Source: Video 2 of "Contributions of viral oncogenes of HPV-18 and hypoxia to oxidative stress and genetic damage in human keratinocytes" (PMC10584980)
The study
The authors compare HaCaT cells, a spontaneously immortalized human keratinocyte line, with HaCaT cells carrying the HPV-18 oncogenes E5, E6 and E7, in normoxia and in hypoxia. They measure oxidative stress, DNA damage and nuclear structure. Hypoxia is produced by covering the cultured cells with a coverslip, which limits their oxygen supply.

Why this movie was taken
It follows the parental HaCaT cells, without viral oncogenes, under thin glass coverslips; Supplementary Video 1 is the counterpart with the oncogene-carrying cells. Live cells were imaged on a quantitative phase microscope (Nanolive 3D Cell Explorer-Fluo). No fluorescent marker is described for this movie: grey levels reflect refractive index, from which the authors calculate dry mass density, so brighter generally means denser material. Single panel, one image every 10 min for 24 h (144 frames). No clock or scale bar is visible in the frames supplied; whether each frame is one slice or a projection is not stated.

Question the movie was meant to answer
Does the appearance of the cells, and of their nuclei in particular, change during 24 h under a coverslip, and if so how?

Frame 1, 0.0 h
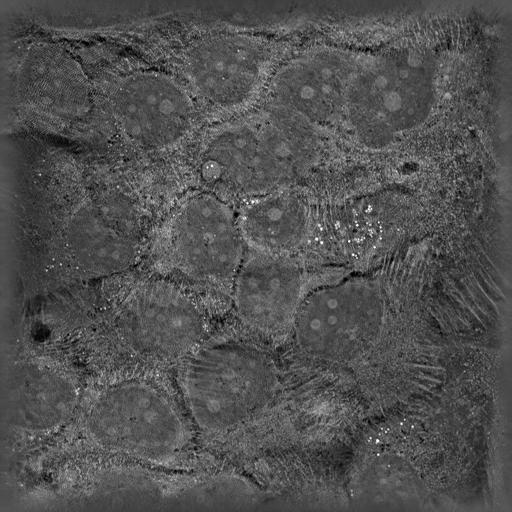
The system is a sheet of HaCaT keratinocytes, epidermal cells that grow attached to glass and to one another through cadherin junctions and desmosomes, braced by actin and keratin filaments. Under the coverslip, oxygen can enter only from the edges while the cells' mitochondria keep consuming it, so oxygen should fall over the coming hours; a related coverslip chamber lowers oxygen and also acidifies HaCaT cultures, mainly through trapped CO2 (PMC9755289). Cells usually respond by stabilising HIF, shifting to glycolysis and saving ATP. The experiment asks whether this stress alters the cells and especially their nuclei.

At the start the sheet looks healthy and nearly confluent. The nuclei are large and in interphase, mostly oval, with smooth, evenly dispersed chromatin less dense than the surrounding cytoplasm and several compact, round nucleoli, which suggests active ribosome production. The largest upper nucleus already bears a small rounded lobe at the same low density. The cytoplasm is finely granular with organelles, and a few cells hold clusters of very dense droplets, probably lipid. Narrow low-density clefts separate neighbours, and parallel fibres, probably actin bundles or folds of the cell edge, show that cells are spread and under tension. I see no mitotic figures or condensed nuclei. The isolated low-density pockets are probably fluid vacuoles or small gaps. This is the baseline; the image alone cannot tell how much oxygen remains.

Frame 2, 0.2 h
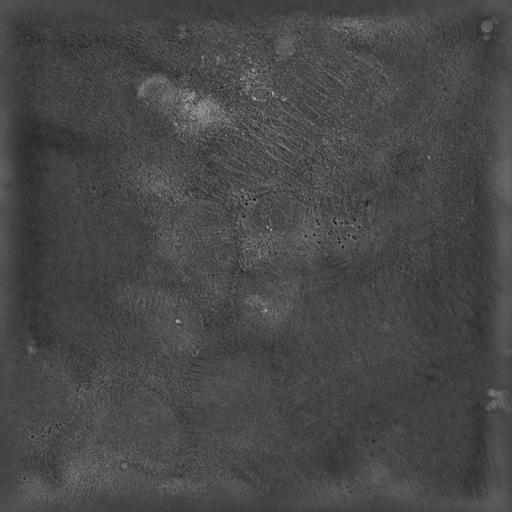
The keratinocytes are probably still in the same sheet, with little real change. Nuclei, nucleoli and cell borders fade across the whole field within 10 min, but the droplet clusters beside the central nucleus keep nearly the same arrangement while their contrast reverses from dense to dark. Compact, strongly refracting lipid droplets would do this if the focal plane had shifted, so the fading should not be read as nuclear breakdown or loss of dry mass. One nuclear outline is still faintly visible next to its droplets, which also argues against cell detachment or lysis.

The new plane shows another level of the cells: fine parallel fibres cross the region where nuclei lay, probably cortical actin bundles or surface folds above them, although basal stress fibres are possible. The diffuse dense mounds may be raised cell surfaces or material on the sheet. No hypoxic response can be identified yet, and nuclei must be compared at matching focus.

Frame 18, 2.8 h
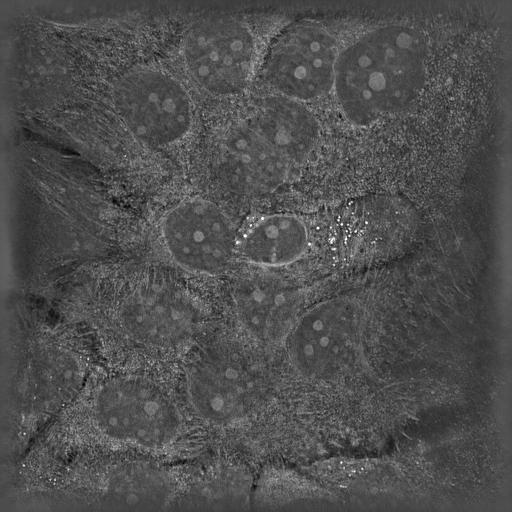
The keratinocytes have kept their sheet and nuclear organisation through the first 2.8 h. Large interphase nuclei with smooth outlines, pale nucleoplasm and several round nucleoli are again visible, and the droplets are dense once more. This recovery supports a focus shift, not nuclear loss, at 0.2 h. Nucleoli persist as compact bodies, so nothing suggests gross nucleolar breakdown, although shape alone cannot measure ribosome production. I see no mitosis, chromatin condensation or fragmentation.

The droplet-bearing central cell stands out: its nucleus now looks smaller and more oval than its neighbours', with a dense rim and an internal streak, possibly an envelope fold. Local squeezing or early compaction could explain this, but so could a different optical section. It carries about as many dense droplets as at the start, so there is no sign yet of extra lipid storage. Low-density clefts at some cell borders could mark slight retraction.

Correction: the dense clumps earlier suggested as raised cell surfaces include material that changes position above the sheet, so are probably loose debris.

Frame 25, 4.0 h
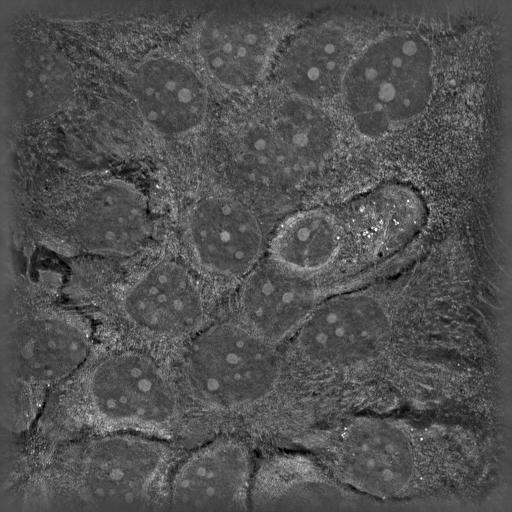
The keratinocyte sheet is rearranging while its nuclei stay in interphase. Most nuclei shift the same way, partly perhaps stage drift, but by unequal amounts. The droplet-bearing cell's nucleus advances more than its rounded far end, so this cell is probably shortening as cortical actomyosin contracts. Its nucleus has become rounder while keeping its streak, which fits relief of squeezing better than progressive compaction. Droplets behind it are no longer seen in this section, so I infer no change in lipid load.

Clefts around this and several other cells are sharper, with a clear gap at one side of the sheet. This suggests partial retraction at junctions, although a different focal level also sharpens borders.

The small smooth lobe on the largest upper nucleus, there since the start, is now set off by a thin boundary across its base. Its persistence makes it a lasting feature of this nucleus and not a new bleb; the boundary could be an envelope fold, or the mark of an adjacent vacuole. Elsewhere chromatin remains even and nucleoli compact, with no sign of cell death.

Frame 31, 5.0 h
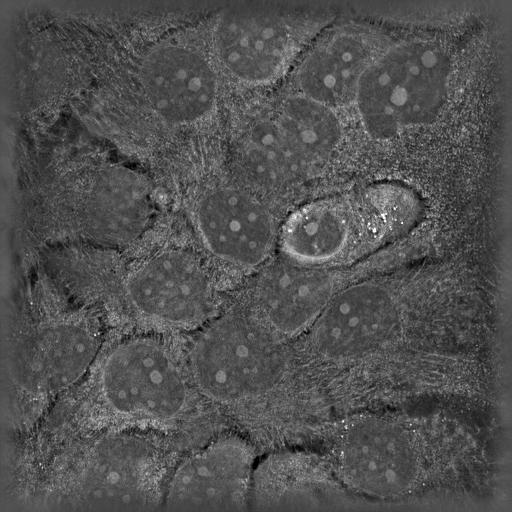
The droplet-bearing keratinocyte keeps contracting while the sheet around it glides slowly. Nuclei in different parts of the sheet move at different speeds, so at least part of this is collective cell movement and not stage drift. Its own nucleus is carried along with its neighbours, but its far end pulls back slightly against that movement, so the cell is about a tenth shorter. Its cytoplasm looks denser around the nucleus and at the far end. Actomyosin shortening and rounding would thicken the cell and produce this, although water loss is possible. The nucleus keeps its streak and main nucleolus without clear further shrinkage, so apoptosis is not indicated.

The gap at one side of the sheet loses its dark open form by about 4.5 h, leaving fibrous cytoplasm bounded by clefts, probably because neighbouring cells spread into it. A cleft nearby lengthens, so adhesion is being remodelled rather than uniformly lost.

The large upper nucleus's lobe moves with it and now joins it broadly at matching density. This favours a nuclear lobe with an envelope fold over the vacuole suggested earlier. Other nuclei are unchanged.

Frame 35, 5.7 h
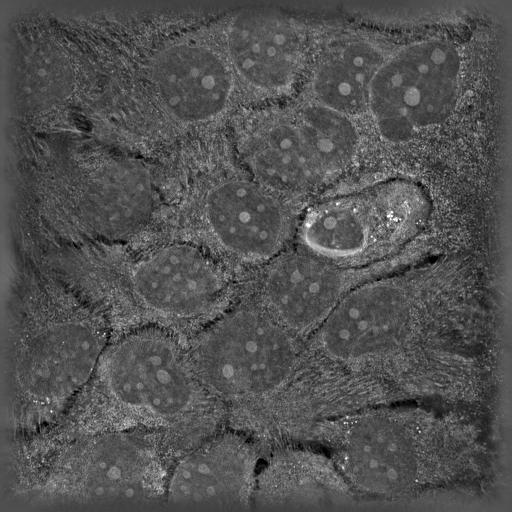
The droplet-bearing keratinocyte keeps contracting. Its nucleus moves ahead of neighbouring nuclei while its far end lags, shortening the cell by roughly another tenth. The waist along its upper border has filled out by 5.3 h, as expected if cortical actomyosin is rounding the cell. Its droplets rearrange within the cytoplasm, but their number cannot be judged.

Its nucleus becomes flatter and slightly smaller in this section, with a dense crescent along one side. Squeezing by the cortex or tilting could do this; mild compaction is possible, but the clear nucleolus and absence of collapsed chromatin do not indicate apoptosis.

The large upper nucleus's lobe becomes rounder, with a clearer boundary and narrower neck by 5.5 to 5.7 h. It lacks visible nucleoli, so a weak spot in the lamina could underlie it, but a lobe present from the start is likelier to be a standing nuclear shape now pinched or tilted than a fresh bleb.

Toothed clefts sharpen beside several cells, probably local retraction between remaining adhesions, although focus may contribute. Most other nuclei remain in interphase with compact nucleoli.

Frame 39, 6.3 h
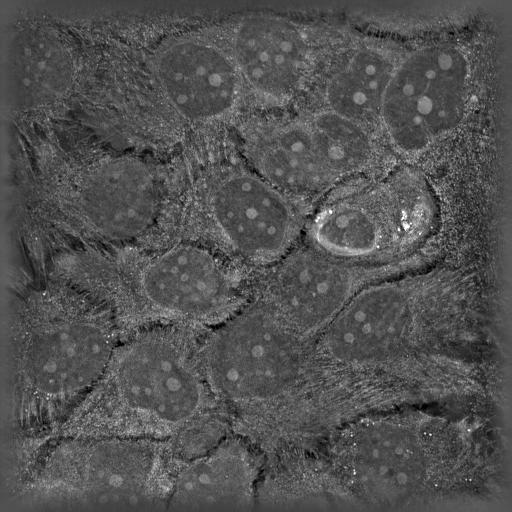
The droplet-bearing keratinocyte has stopped shortening and is now broadening. Its nucleus and far end advance together with the neighbouring nuclei, while its upper border bulges toward the large lobed nucleus, mostly after 6.0 h. Cortical tension is probably still rounding the cell against its neighbours, although a curved inner border fades as an outer one sharpens, so overlapping cell edges or a changed optical section may exaggerate the widening. Its nucleus keeps the dense crescent and main nucleolus, without condensation or fragmentation.

The lobe of the large upper nucleus becomes shallower: the neck widens, the notch smooths and the dividing line weakens by 6.3 h. This reversible change of shape fits local squeezing or tilting of a standing lobe better than a rupture-prone bleb.

The small gap among the lowest cells closes by 6.0 h, and a rounded patch of cytoplasm appears nearby, probably a spreading edge. Meanwhile fibres and clefts become clearer at the opposite side of the sheet, so junctions are remodelling rather than collectively failing.

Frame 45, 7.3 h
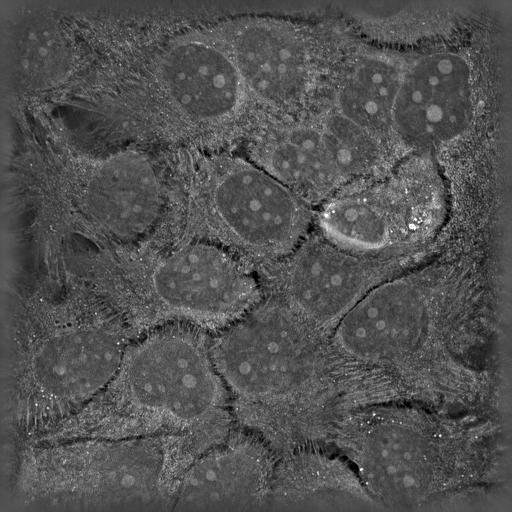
The keratinocytes are loosening more of their shared borders while remaining a sheet. Toothed clefts lengthen and join around several central cells, and a scalloped gap opens among the lowest cells from about 7.0 h. On the opposite side of the sheet a gap opens by 6.5 to 6.7 h along the upper border of the left-hand cell, not at the 4.0 h gap below it, and by 7.3 h a small window also appears below that cell. The teeth are probably retraction fibres or membrane bridges held at surviving adhesions while actomyosin pulls the edges apart; focus may sharpen them, but the new openings are harder to explain that way.

The droplet-bearing cell keeps its length but extends a corner toward the large lobed nucleus, appearing to meet it by about 7.2 h. Spreading or overlap by its neighbour is likelier than simple rounding, so my earlier rounding explanation weakens. Its droplets scatter and then regroup, suggesting cytoplasmic transport or flow. Its dense crescent persists without nuclear collapse.

The large nucleus's lobe shortens further as the corner approaches, consistent with local squeezing or tilting. Other nuclei remain in interphase with compact nucleoli.

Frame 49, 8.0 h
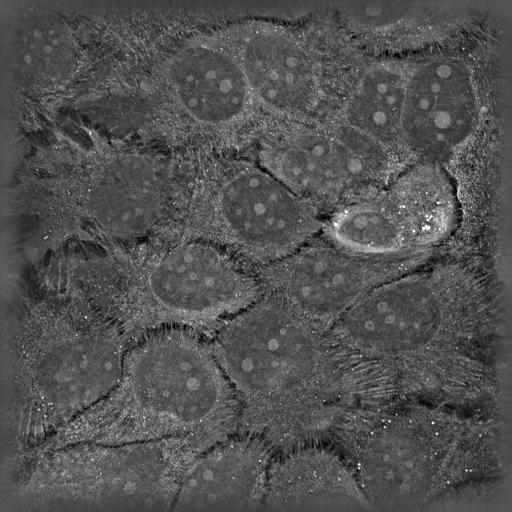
The keratinocytes now re-cover several of the gaps they opened earlier, so the loosening is partly reversible. Fibrous cytoplasm breaks up the gap at one side of the sheet, mostly after 7.7 h, and the scalloped gap among the lowest cells narrows to a toothed cleft. Actin-driven edges probably spread back along surviving adhesions. Some nuclei nearby blur, so focus may exaggerate the closure.

The droplet-bearing cell keeps its length, but its nucleus becomes flatter and smaller in this section, with a fainter nucleolus. Dense cytoplasm now wraps much of the nucleus rather than forming one crescent, probably through cortical squeezing or tilting; early compaction is possible, but chromatin has not collapsed. Droplets scatter through the far half by 7.7 h, then gather at its end, which fits transport or flow better than new lipid.

The large upper nucleus narrows, shows a fine internal line from 7.5 h, probably an envelope fold, and its pale lobe extends again toward the advancing corner. This supports reversible deformation. Other nuclei remain in interphase.

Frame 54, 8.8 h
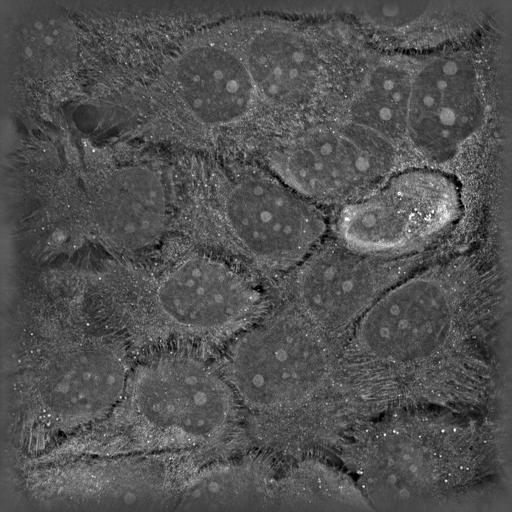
The droplet-bearing keratinocyte is contracting again. Its corner withdraws from the large lobed nucleus, mostly after 8.3 h, and by 8.8 h the cell is a smooth, slightly shorter oval, separated from the cells above by an almost continuous cleft. Its cytoplasm looks denser across the whole cell, as expected if cortical actomyosin rounds and thickens it, though water loss could contribute. Its nucleus keeps a nucleolus, and its weaker outline probably reflects tilt or overlying cytoplasm rather than compaction. Droplets regroup in the far half.

As the corner leaves, the large nucleus's lobe becomes a broad, smooth extension at matching density. This fits relief from squeezing or overlap and again argues against a lamina bleb.

Elsewhere, the cleft between two lower-left cells widens into a band crossed by parallel strands, probably retraction fibres or bridges still anchored at junctions. The left-hand gap reopens from 8.3 h, so the re-covering at 8.0 h was temporary. Other nuclei remain in interphase.

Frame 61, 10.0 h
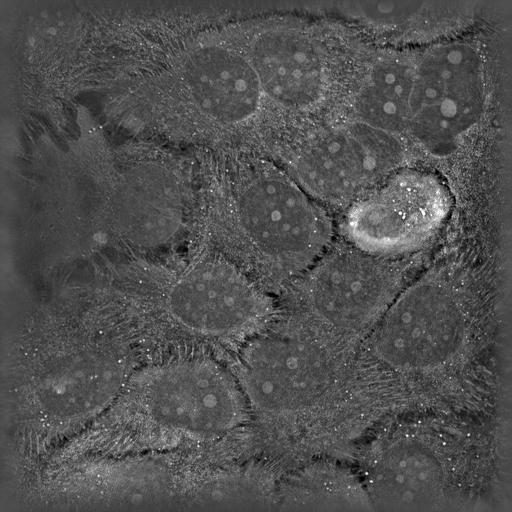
The droplet-bearing keratinocyte keeps contracting and thickening. Its far end pulls back while its nuclear end moves along with the neighbouring nuclei, so the cell is about 15% shorter, mostly after 9.3 h, and its upper border indents into a kidney shape by 9.8 to 10.0 h. Dense cytoplasm now surrounds a less distinct nucleus and nucleolus. Actomyosin rounding that brings more cytoplasm over the nucleus would do this; shrinkage by water loss or early death remains possible, but I see no collapsed chromatin, fragmentation or blebbing.

The large upper nucleus develops a sharply bounded cap at its tip, by 9.8 h less dense than its nucleoplasm. This weakens my 8.8 h reading of a simple extension: a chromatin-poor bleb or an adjacent fluid vacuole is again plausible. Its internal lines now branch, probably envelope folds.

The left-hand gap extends into a toothed opening from about 9.7 h, suggesting renewed junctional retraction. The neighbouring cytoplasm turns smooth and featureless, perhaps a spreading lamella, but nearby blur suggests defocus. Other nuclei remain in interphase.

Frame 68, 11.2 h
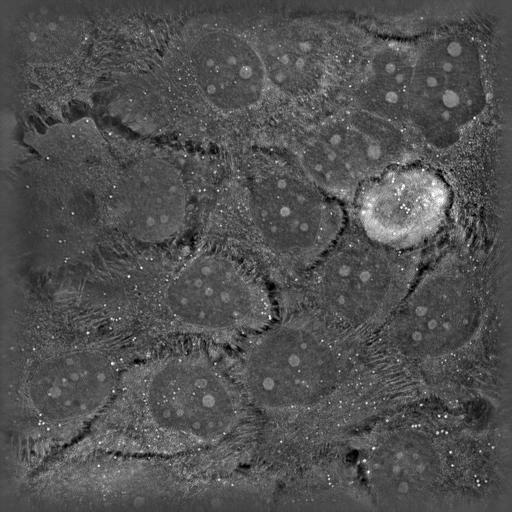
The droplet-bearing keratinocyte is rounding up and losing contact with its neighbours. Its kidney-shaped indentation fills by 10.7 h, and by 11.2 h it is a shorter, almost circular cell, ringed by a scalloped cleft that has also opened on its nuclear side. Cortical actomyosin is probably pulling in the edges while adhesions yield. Dense cytoplasm now surrounds a paler centre with overlying droplets, and I can no longer identify the main nucleolus with confidence. Preparation for mitosis is possible, but the hours-long rounding and lack of visible chromosomes do not favour it; early death or detachment remains possible, without blebbing or fragmentation.

The large upper nucleus keeps its pale cap. Its boundary softens around 10.7 h, but at 11.2 h the tip is still a rounded lobe less dense than the rest of the nucleoplasm and continuous with it, so a chromatin-poor lobe of this nucleus is likelier than the separate vacuole raised at 10.0 h.

Between lower cells, the scalloped gap shrinks to a slit, while clefts beside two central cells become smoother arcs, suggesting continued junction remodelling. Sharper nuclei nearby indicate some focus change; they remain in interphase.

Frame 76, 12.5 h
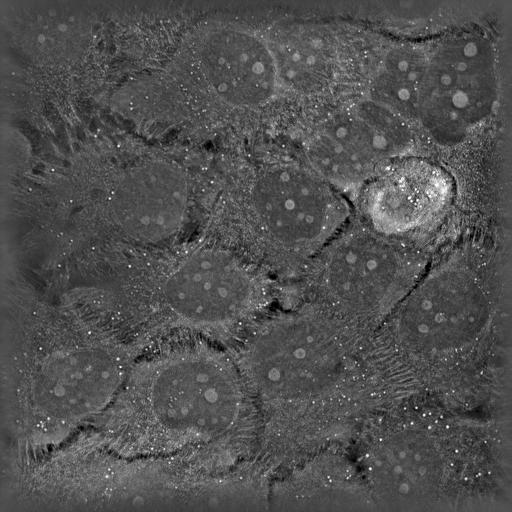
The droplet-bearing keratinocyte has paused its contraction and may be flattening and re-sealing to its neighbours. It keeps roughly the same size and drifts with the adjacent nuclei. From about 11.8 h its dense rim becomes weaker and uneven, and by 12.5 h the encircling cleft is thin above and mostly gone below. Relaxing cortical actomyosin and neighbours spreading back along surviving adhesions could do this, although a section change could also soften the rim. A rounded body, probably its nucleolus, is clearer again, which with the absence of fragmentation weakens the early-death reading of 11.2 h.

Small dense droplets are now spreading through the other cells as well: about 80 stand out across the sheet, against about 30 at 8.0 h, while overall sharpness is unchanged. Lipid storage is probable, since droplets accumulate in hypoxic cancer cells through HIF-driven block of lipolysis (PMC5739538), but no marker identifies them.

Elsewhere, junctions keep remodelling. The left-hand toothed gap breaks up by about 12.0 h, leaving strand-crossed openings, and a central cell's long cleft splits into small pockets by 12.3 h. Other nuclei remain in interphase.

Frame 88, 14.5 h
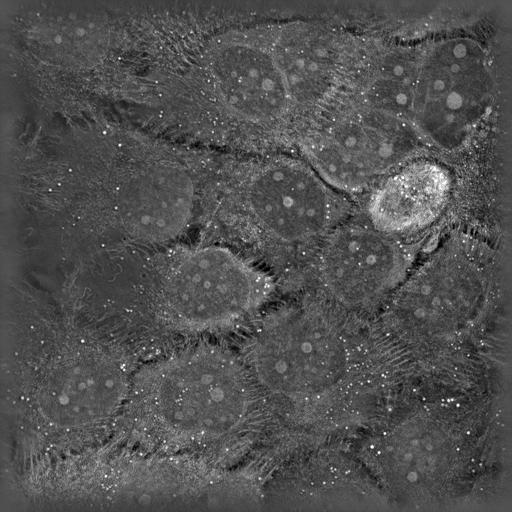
The droplet-bearing keratinocyte has resumed contracting, so the flattening and re-sealing I suggested at 12.5 h was at most brief. From about 13.5 h it narrows into a smaller, uniformly dense oval, about 15% smaller in outline, as expected if cortical actomyosin thickens it, although water loss could add density. Neighbouring cytoplasm fills much of the space it leaves, softening its cleft. Its nucleus becomes harder to outline, but no fragments or blebs appear. A dense, layered body grows in the cleft below it from about 13.8 h, probably a folded or ruffling membrane.

A second, more central cell shows a similar but milder change: its margin grows dense, especially at its droplet-bearing end, and toothed clefts surround much of it, while the flat lamella beyond it becomes smooth, with curly threads that are probably mitochondria. Its nucleus keeps several nucleoli.

The sheet itself begins to draw together after 13.8 h: the nuclei nearest the droplet-bearing cell reverse their long glide and shift back toward the rest by about a tenth of a nuclear width. Contraction is therefore no longer confined to two cells. Dense droplets keep increasing, to about 120. The large upper nucleus retains its fold lines and tapered lobe; visible nuclei remain in interphase.

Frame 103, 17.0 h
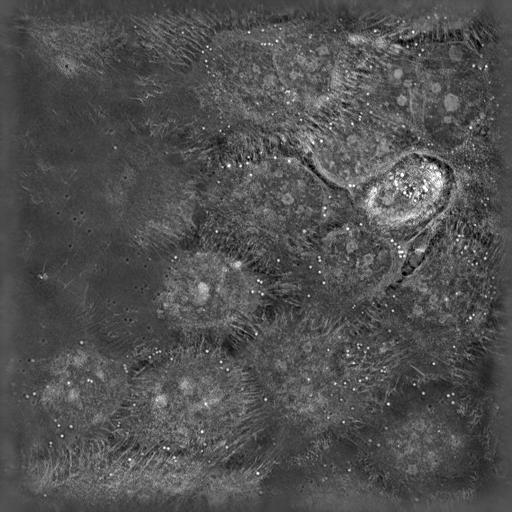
The whole sheet comes almost to rest. Until about 14.5 h the cytoplasm reshuffled so fast that only about a quarter to a third of the dense droplets lay in the same place 10 min later; by 16.5 h about four fifths do, and the cytoplasmic grain and mitochondria-like threads hold their pattern too. Nuclei draw together until about 15 h, then stop. Arrest of all regions within about two hours fits loss of ATP for motors and actomyosin, but acidification or death of the cells could also do it.

The nuclei change with it. Between about 14.5 and 16 h their smooth nucleoplasm turns mottled and loses its low density relative to nearby cytoplasm, least in the large upper nucleus, while nucleoli remain. ATP depletion compacts chromatin within minutes in HeLa cells (PMC3694102), so coarsened chromatin is probable, although protein aggregation or a changed section could contribute. The extra blur and dark droplets on the left at 17.0 h appear in one step and are defocus.

The droplet-bearing cell barely shrinks after 15 h, when a smooth cleft has opened around its far end, lined by its neighbour's thin edge. A rounded body, probably its nucleolus, shows without fragmentation. Droplets keep multiplying across the sheet.

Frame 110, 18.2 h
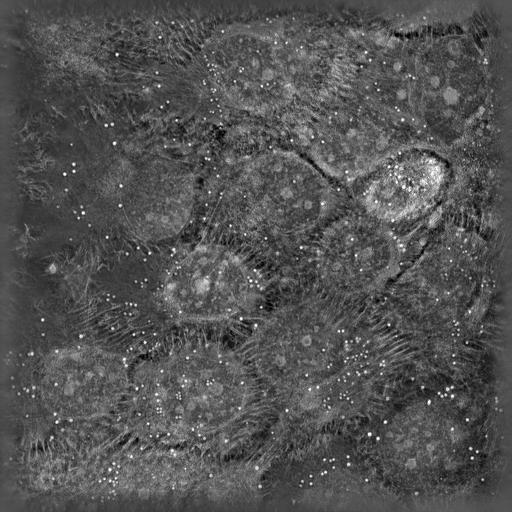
The keratinocyte sheet stays arrested. Nuclei, clefts, droplets and fine cytoplasmic grain keep the same pattern from one image to the next, apart from one small shift of the whole field at 18.2 h, which is a stage jump. Cells with working motors would reshuffle their organelles within minutes, as these did earlier, so active transport has probably failed; whether the cells are alive cannot be seen.

The blur of 17.0 h is gone by 17.2 h, when left-hand nuclear outlines, dense droplets and strands return together, as refocusing would do. The nuclei do not regain their earlier smoothness, however. Their nucleoplasm remains mottled and about as dense as the cytoplasm, or denser, so that change is lasting and separate from the brief defocus. Compact nucleoli persist, without shrunken or fragmented nuclei.

The droplet-bearing cell keeps a constant outline. With nothing else moving, this need not mean active cortical tension; a stiffened cortex would hold it equally well. In the cleft below it, the rounded compartment seen at 17.0 h is replaced by dense bodies beside the strands as soon as focus returns, so it was probably another optical section of the same membrane folds.

The second contracted cell shows several dense bodies, a sharp lower edge and toothed clefts.

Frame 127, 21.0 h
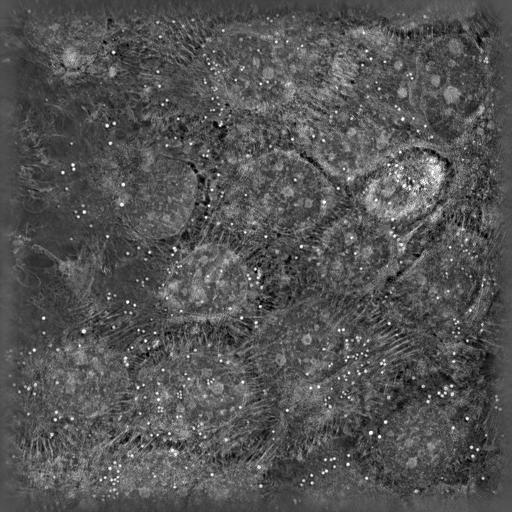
The keratinocyte sheet remains arrested, with neighbouring nuclei showing no measurable movement relative to one another for almost 3 h. The droplet-bearing cell keeps its size and position. Its nucleolus shows clearly within the paler interior at several moments, and no fragmentation or blebbing appears, so apoptosis is not indicated, but stillness and intact outlines would also fit cells that have lost their energy supply or died without lysing.

The second contracted cell keeps its outline and toothed clefts. Its compact dense body stands out until about 19.3 h, then fades among several others; it brightens and dims as the focus wavers, so I infer no nucleolar loss.

Only small changes remain. A cleft beside the left-central cell opens into a crisp gap between about 19.5 and 19.8 h, which could be late slippage of a tethered edge, and the upper part of the cleft below the droplet-bearing cell partly fills. Left-side nuclei fade and partly recover with focus.

Nuclei whose outlines can be followed keep compact nucleoli, yet their nucleoplasm stays mottled and has lost the low density relative to cytoplasm that it had in the first 14 h. Low oxygen, acidity or cell death could each maintain this; the images cannot separate them.

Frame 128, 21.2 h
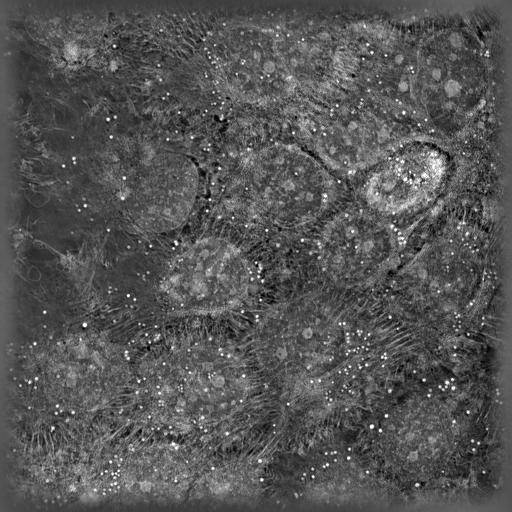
The keratinocyte sheet shows no clear biological change in these 10 min. Nuclei, clefts and the dense material over the sheet all move the same way by about the same small amount, so this is stage drift rather than collective migration.

The droplet-bearing cell keeps its rounded shape, its size and its cleft. Because its droplets and grain also hold their pattern, as they do throughout the sheet, this does not show active tension; a stiffened cell would look the same. Its paler interior stands out slightly better against the dense cytoplasm, with the rounded body, probably its nucleolus, still inside and no fragmentation or blebbing. The droplets in this cell and the row beside the strands in the lower cleft look crisper, but so do droplets and nucleoli in neighbouring cells. A small refocus therefore explains this better than new lipid.

The second contracted cell keeps its toothed clefts and several nucleoli. Other nuclei keep compact nucleoli and mottled nucleoplasm, so the arrest continues.

